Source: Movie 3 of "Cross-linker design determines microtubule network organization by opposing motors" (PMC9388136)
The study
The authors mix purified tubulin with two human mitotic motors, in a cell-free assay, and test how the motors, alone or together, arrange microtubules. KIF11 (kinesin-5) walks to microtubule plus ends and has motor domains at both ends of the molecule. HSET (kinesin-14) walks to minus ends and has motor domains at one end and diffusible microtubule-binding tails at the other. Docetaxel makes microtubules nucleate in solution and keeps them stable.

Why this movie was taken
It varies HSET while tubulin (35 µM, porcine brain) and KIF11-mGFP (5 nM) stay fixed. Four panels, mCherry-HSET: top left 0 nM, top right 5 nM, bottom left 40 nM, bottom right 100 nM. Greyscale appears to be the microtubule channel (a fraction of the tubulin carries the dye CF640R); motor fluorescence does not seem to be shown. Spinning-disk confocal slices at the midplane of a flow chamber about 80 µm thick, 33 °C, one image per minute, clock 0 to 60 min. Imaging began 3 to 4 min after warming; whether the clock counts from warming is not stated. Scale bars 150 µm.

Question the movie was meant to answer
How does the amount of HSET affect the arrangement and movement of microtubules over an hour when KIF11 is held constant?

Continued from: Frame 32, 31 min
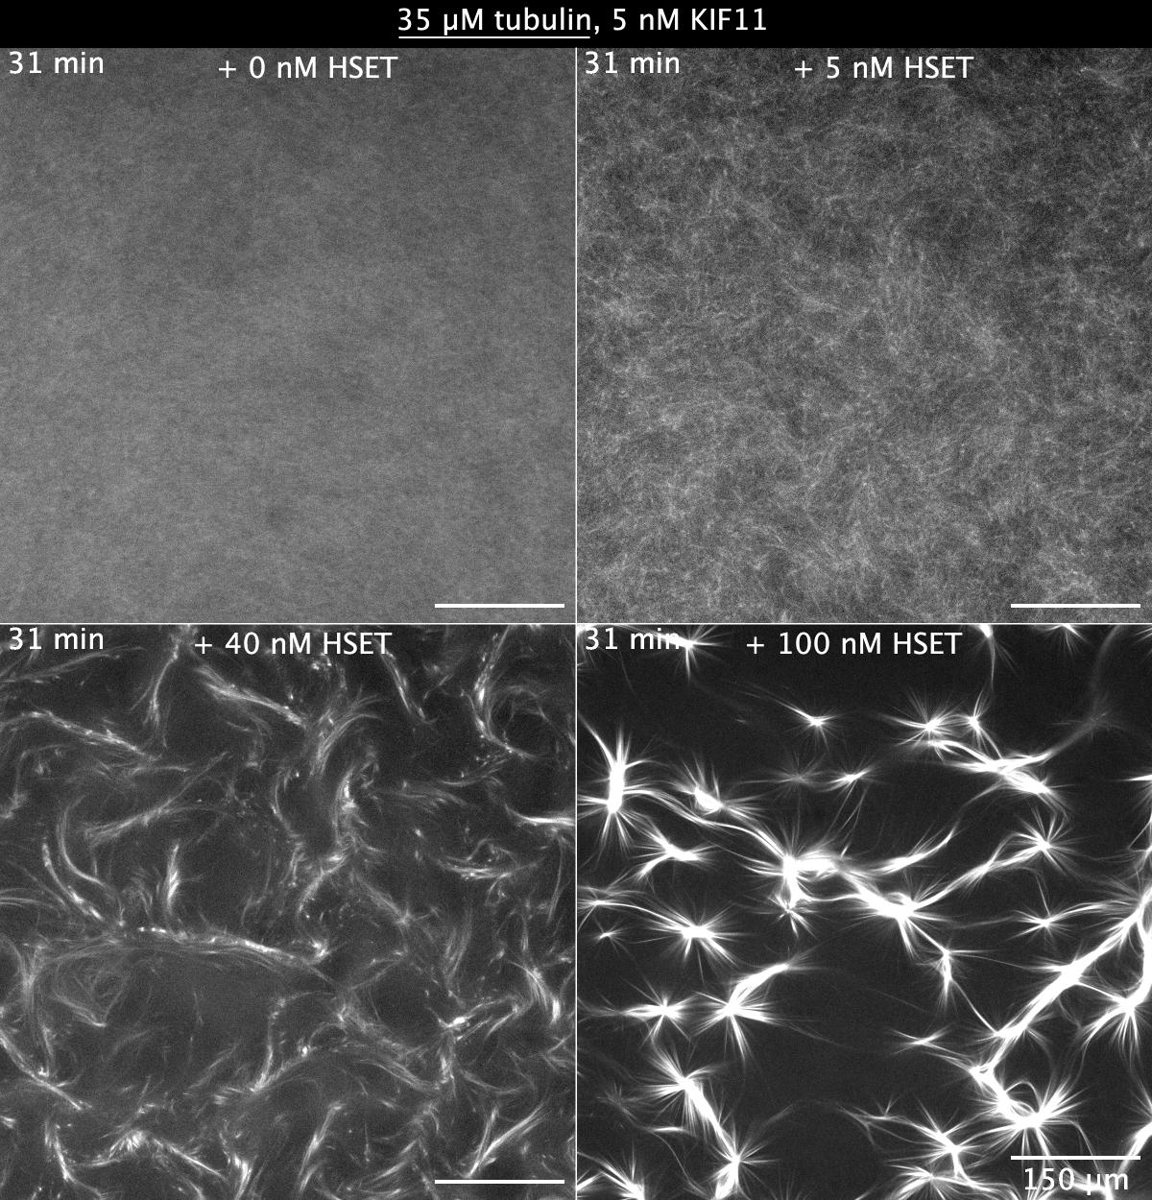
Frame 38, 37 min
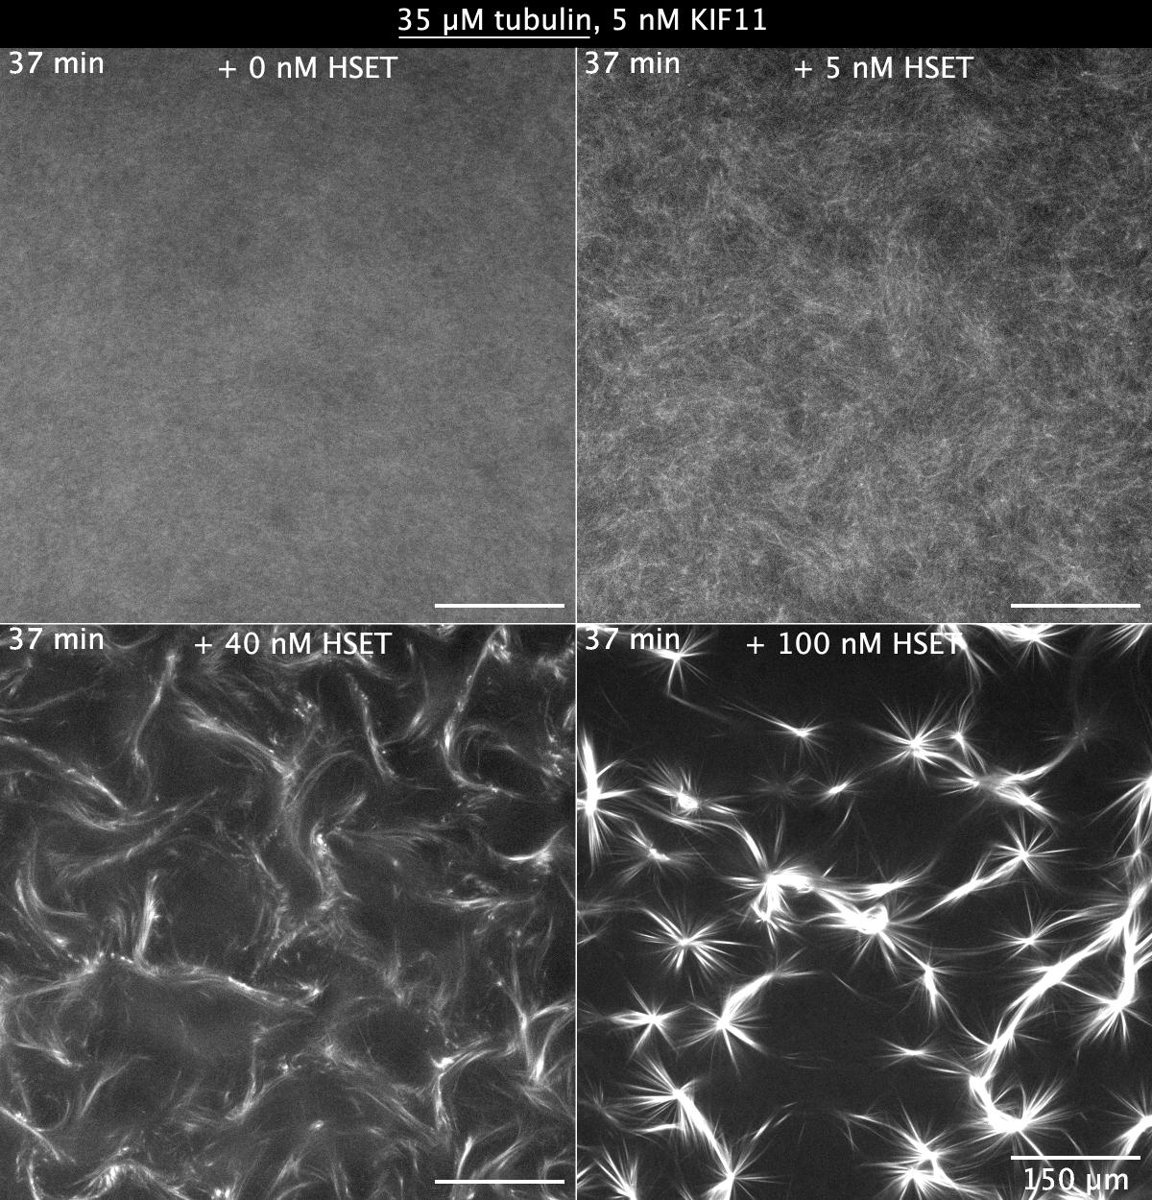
At 40 nM HSET, the curved bundles mostly travel together rather than rearrange. The arch, the central strand and bundles along several edges move roughly 35-50 µm in the same direction over 6 min, at a nearly uniform 8 µm per minute, whereas they shift against one another by only about 2 µm per minute, less than at 20 min. Motion this uniform fits drift or flow at least as well as a pull through connections. Motors still join bundles locally: an upper bundle merges with the central strand into a Y-shaped junction.

At 100 nM, contraction has become local. Upper and central nodes keep creeping back about 15-35 µm, but lower ones now also shift sideways by about 10-17 µm, so part of that motion is shared. Only the two central nodes clearly approach each other, by roughly 10 µm; the leading one of the pair curls into a knot around a small hole, and the free bundle beside them shortens as motors probably reel it in. Links toward the leading nodes thin. Other nodes round into stars as links fade, consistent with HSET gathering minus ends, though polarity remains unseen.

At 5 nM, parallel patches become clearer, so weak crosslinking is probably aligning microtubules; without HSET there is no clear change.

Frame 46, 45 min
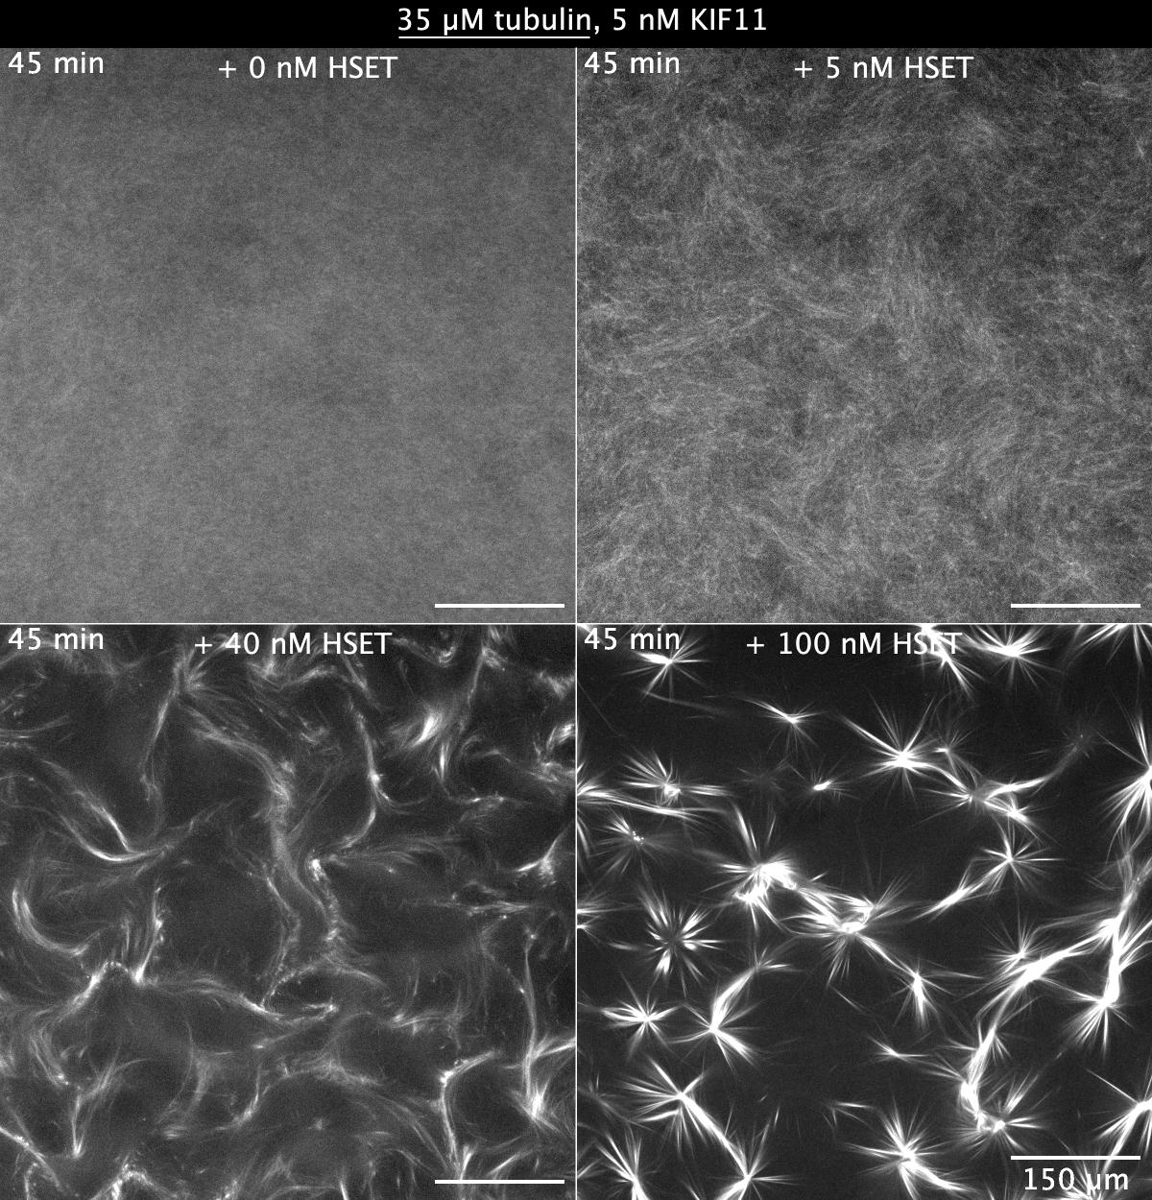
At 100 nM HSET, the microtubules are settling into aster-like nodes with little remaining network-wide pull. Most nodes creep back only about 7-20 µm in 8 min, and trailing nodes have reversed their sideways creep, moving about 13-25 µm away from the middle while upper leading ones still move toward it. The two central nodes stop approaching, staying roughly 115-120 µm apart. Thick chains thin between nodes and splay into fans, as if motors draw microtubules into separate centres. One compact star near the trailing side opens from about 40 min into rays around a dark core, and a few other nodes loosen. Motors may be pushing microtubule ends outward, or motor-rich cores may exclude them, but a slice above or below a spherical aster could look similar; polarity remains unseen.

At 40 nM, the shared drift drops sharply after 37 min, to 2-3 µm per minute. Motors still merge and bend bundles, more slowly: an upper bundle curves round to join the central focus, and a bright fan gathers nearby while spaces stay partly cleared.

At 5 nM, microtubules now clearly align in patches that meet at different angles, as expected from weak crosslinking, though crowding could also do it; without HSET the haze persists.

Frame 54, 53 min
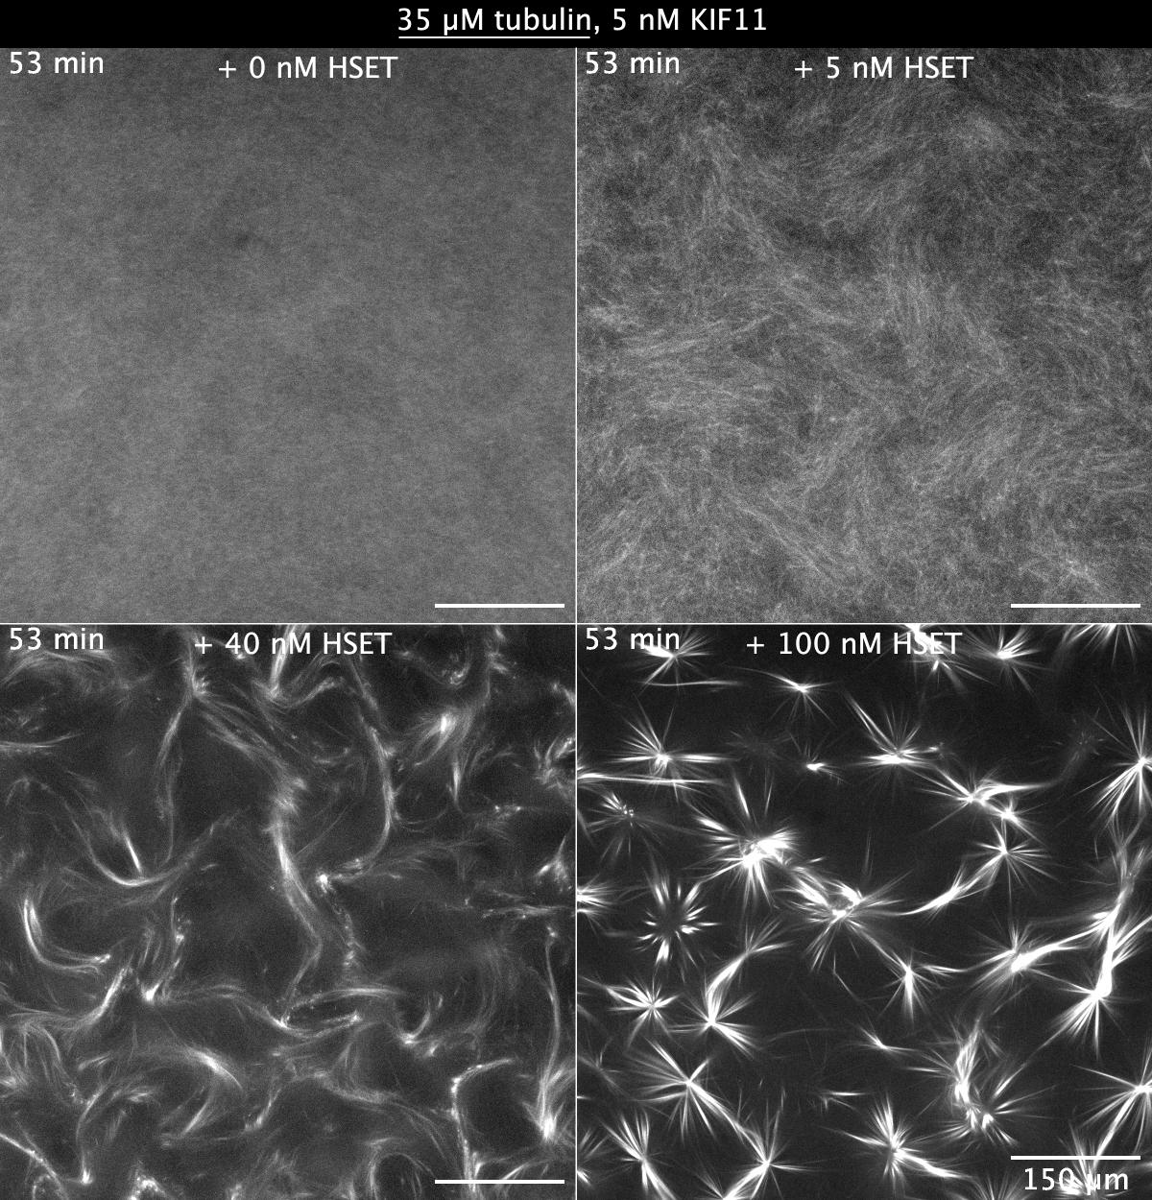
At 100 nM HSET, the connected network is giving way to separate asters, as motors draw microtubules into local centres faster than links between them are kept. The link between the upper central star and its leading neighbour thins to faint rays, and the lower leading chain parts, leaving a frayed cluster. Upper trailing nodes continue their reversed sideways creep, moving about 25-35 µm away from the middle while many leading nodes move less than 10 µm. Such uneven motion suggests nodes now respond to different residual pulls or local flow. The central pair no longer contracts, staying roughly 115-120 µm apart.

The hollow star's core darkens to background, while a small trailing node becomes a cluster of dots, as expected if the slice cuts rays of a spherical aster end-on. That favours the off-centre-slice reading, without excluding an excluded core.

At 40 nM, bundles still bend and gather while much of the network shifts together by roughly 15-30 µm, most of it probably drift. At 5 nM, aligned patches sharpen, strengthening the case for weak crosslinking; without HSET the haze persists.

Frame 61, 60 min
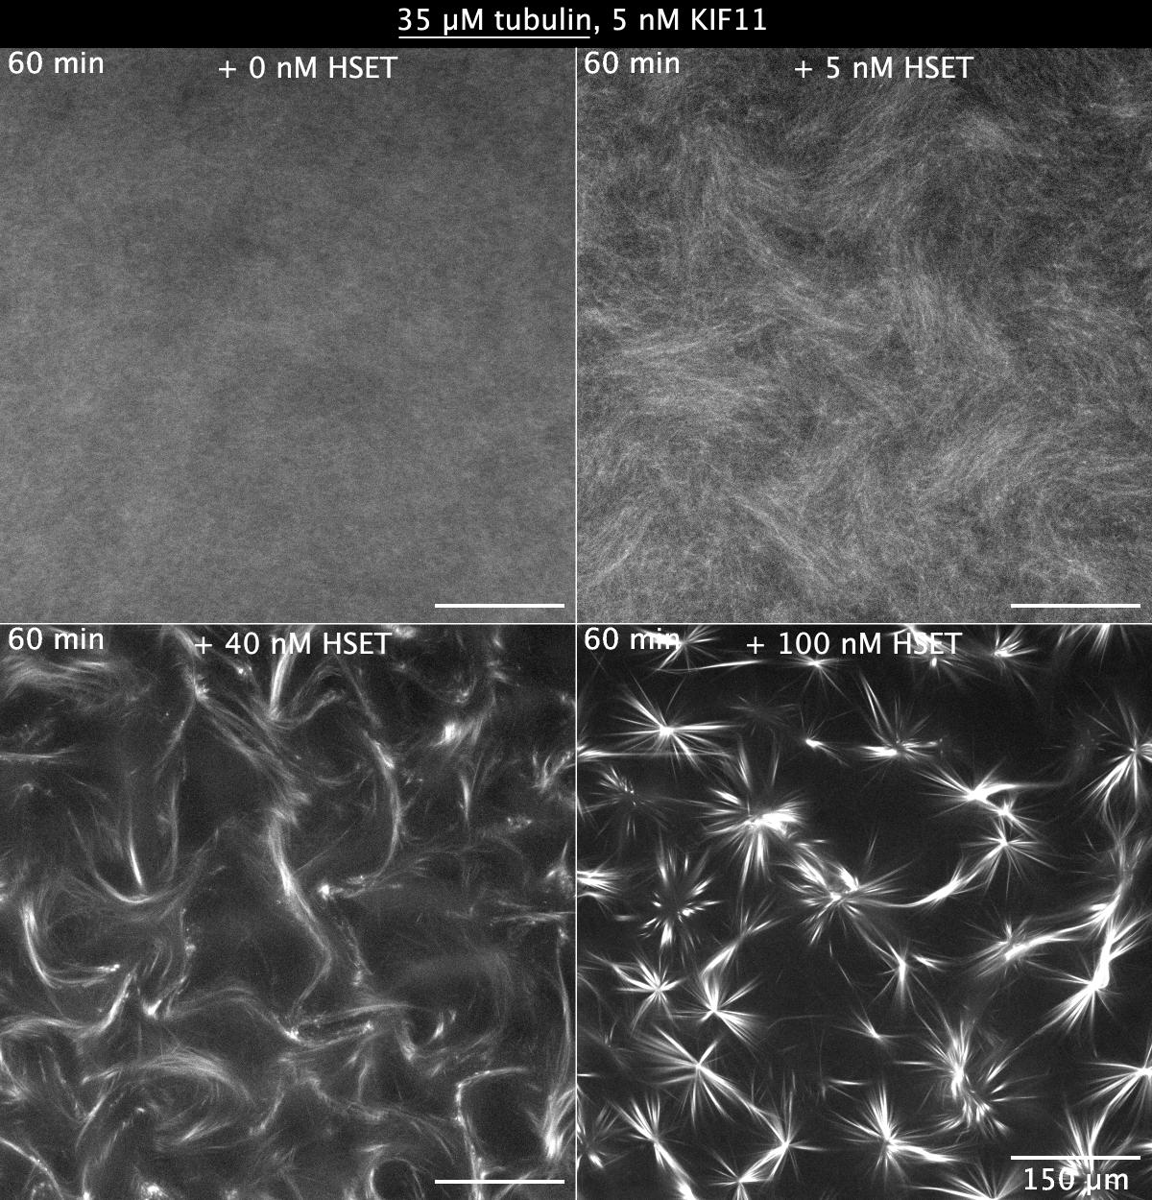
By the end of the hour, 100 nM HSET leaves mostly star-shaped clusters, with only remnants of the earlier force-carrying web. Most nodes now shift in the same sideways direction, by about 25-35 µm on the upper trailing side but 10 µm or less at many leading nodes. Slow drift could explain the shared part, but not this gradient. The central pair holds at roughly 120-125 µm and so does the chain toward the leading cluster, so local contraction has ended. The hollow star persists.

At 40 nM, bundles remain curved and interconnected; several foci shift by roughly 10-20 µm, mostly together, and one fan spreads into a swirl without becoming an aster. At 5 nM, microtubules now form clear curving domains about 100 µm across over much of the field, still without condensing into bright bundles; without HSET, the haze persists.

With KIF11 fixed, more HSET therefore takes microtubules from haze through aligned domains and curved, extending bundles to a contracting web that ends as asters, probably as minus-end gathering increasingly dominates, though polarity was never visible.

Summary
Docetaxel-stabilised microtubules are crosslinked and slid by KIF11 toward plus ends and HSET toward minus ends; with KIF11 fixed, HSET dose decides how strongly they gather. Without HSET, microtubules remain a haze for 60 min, with only faint grain and a nearly uniform drift that fades from about 10 µm per minute. At 5 nM, fine threads appear by 7 min, begin to align at about 27 min and form curving domains by 45-60 min. At 40 nM, short bundles rearrange gradually from about 8-10 min, move against one another most at 17-20 min, and merge into a curved network that then slows and mostly drifts. At 100 nM, bundles branch at 0 min and join into a web by 4-7 min. The web moves and stretches along one axis from the first minute, reverses direction at about 8 min, travels fastest, nearly 50 µm per minute, at about 13 min, and nearly stops by 24 min. It creeps back as links are lost and nodes round up, leaving mostly aster-like clusters by 53-60 min. HSET probably focuses minus ends there, but polarity was not visible.

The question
More HSET makes microtubules bundle earlier, connect more strongly and finally gather into asters. The movie answers this clearly for architecture: 12 min separates haze, threads, bundles and web, while 60 min separates haze, aligned domains, curved network and asters. For movement the answer is partial. At 0 and 5 nM only slow, shared drift was seen; at 40 nM local sliding and bending came first and later travel was largely shared; at 100 nM motion was early, fast and transient, with stretch far above that in the other chambers (compare 8, 12, 20 and 27 min). Flow may still contribute, and each dose shows one field. This movie has no HSET-only panel, but the study's companion movie shows 10 nM HSET alone condensing 35 µM tubulin into asters by 30-60 min, whereas 40 nM HSET with 5 nM KIF11 here does not. KIF11 therefore probably opposes aster formation, as its own nematic bundles in that movie (60 nM) suggest. Earlier work also found that HSET without KIF11 usually makes asters or contractile networks [PMC6198040].

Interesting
1. Asters at 100 nM emerge from a tense web rather than assembling separately (12, 27, 60 min). Local focusing may outcompete long-range links. I am confident of the sequence, less so of the cause. Whole-chamber imaging with tracer beads would separate pull from flow; polarity markers and laser-cut links would test focusing and tension.

2. At 40 nM there is no waiting period before bundles act: alignment rises steadily from about 7 min, and motion between neighbours peaks at 17-20 min at 3-6 µm per minute, then falls below 1 µm per minute by 60 min (10, 16, 20, 37 min). Bundles may jam as they merge, or motors may lose fuel. A companion movie with polarity-marked seeds at this composition shows microtubules sliding with minus ends leading, which would extend mixed-polarity bundles. I am confident of the timing, less of why it stops. Adding fresh ATP late, or marking bundles with bleached stripes, would separate the two.

3. At 5 nM, microtubules slowly align into domains roughly 100 µm across without condensing (27, 45, 60 min). Weak crosslinking, or crowding of growing filaments, could do this. Alignment is clear, its cause uncertain, and the haze could hide similar order without HSET. Polarised-light imaging at both doses, plus motor-inactive HSET, would test it.

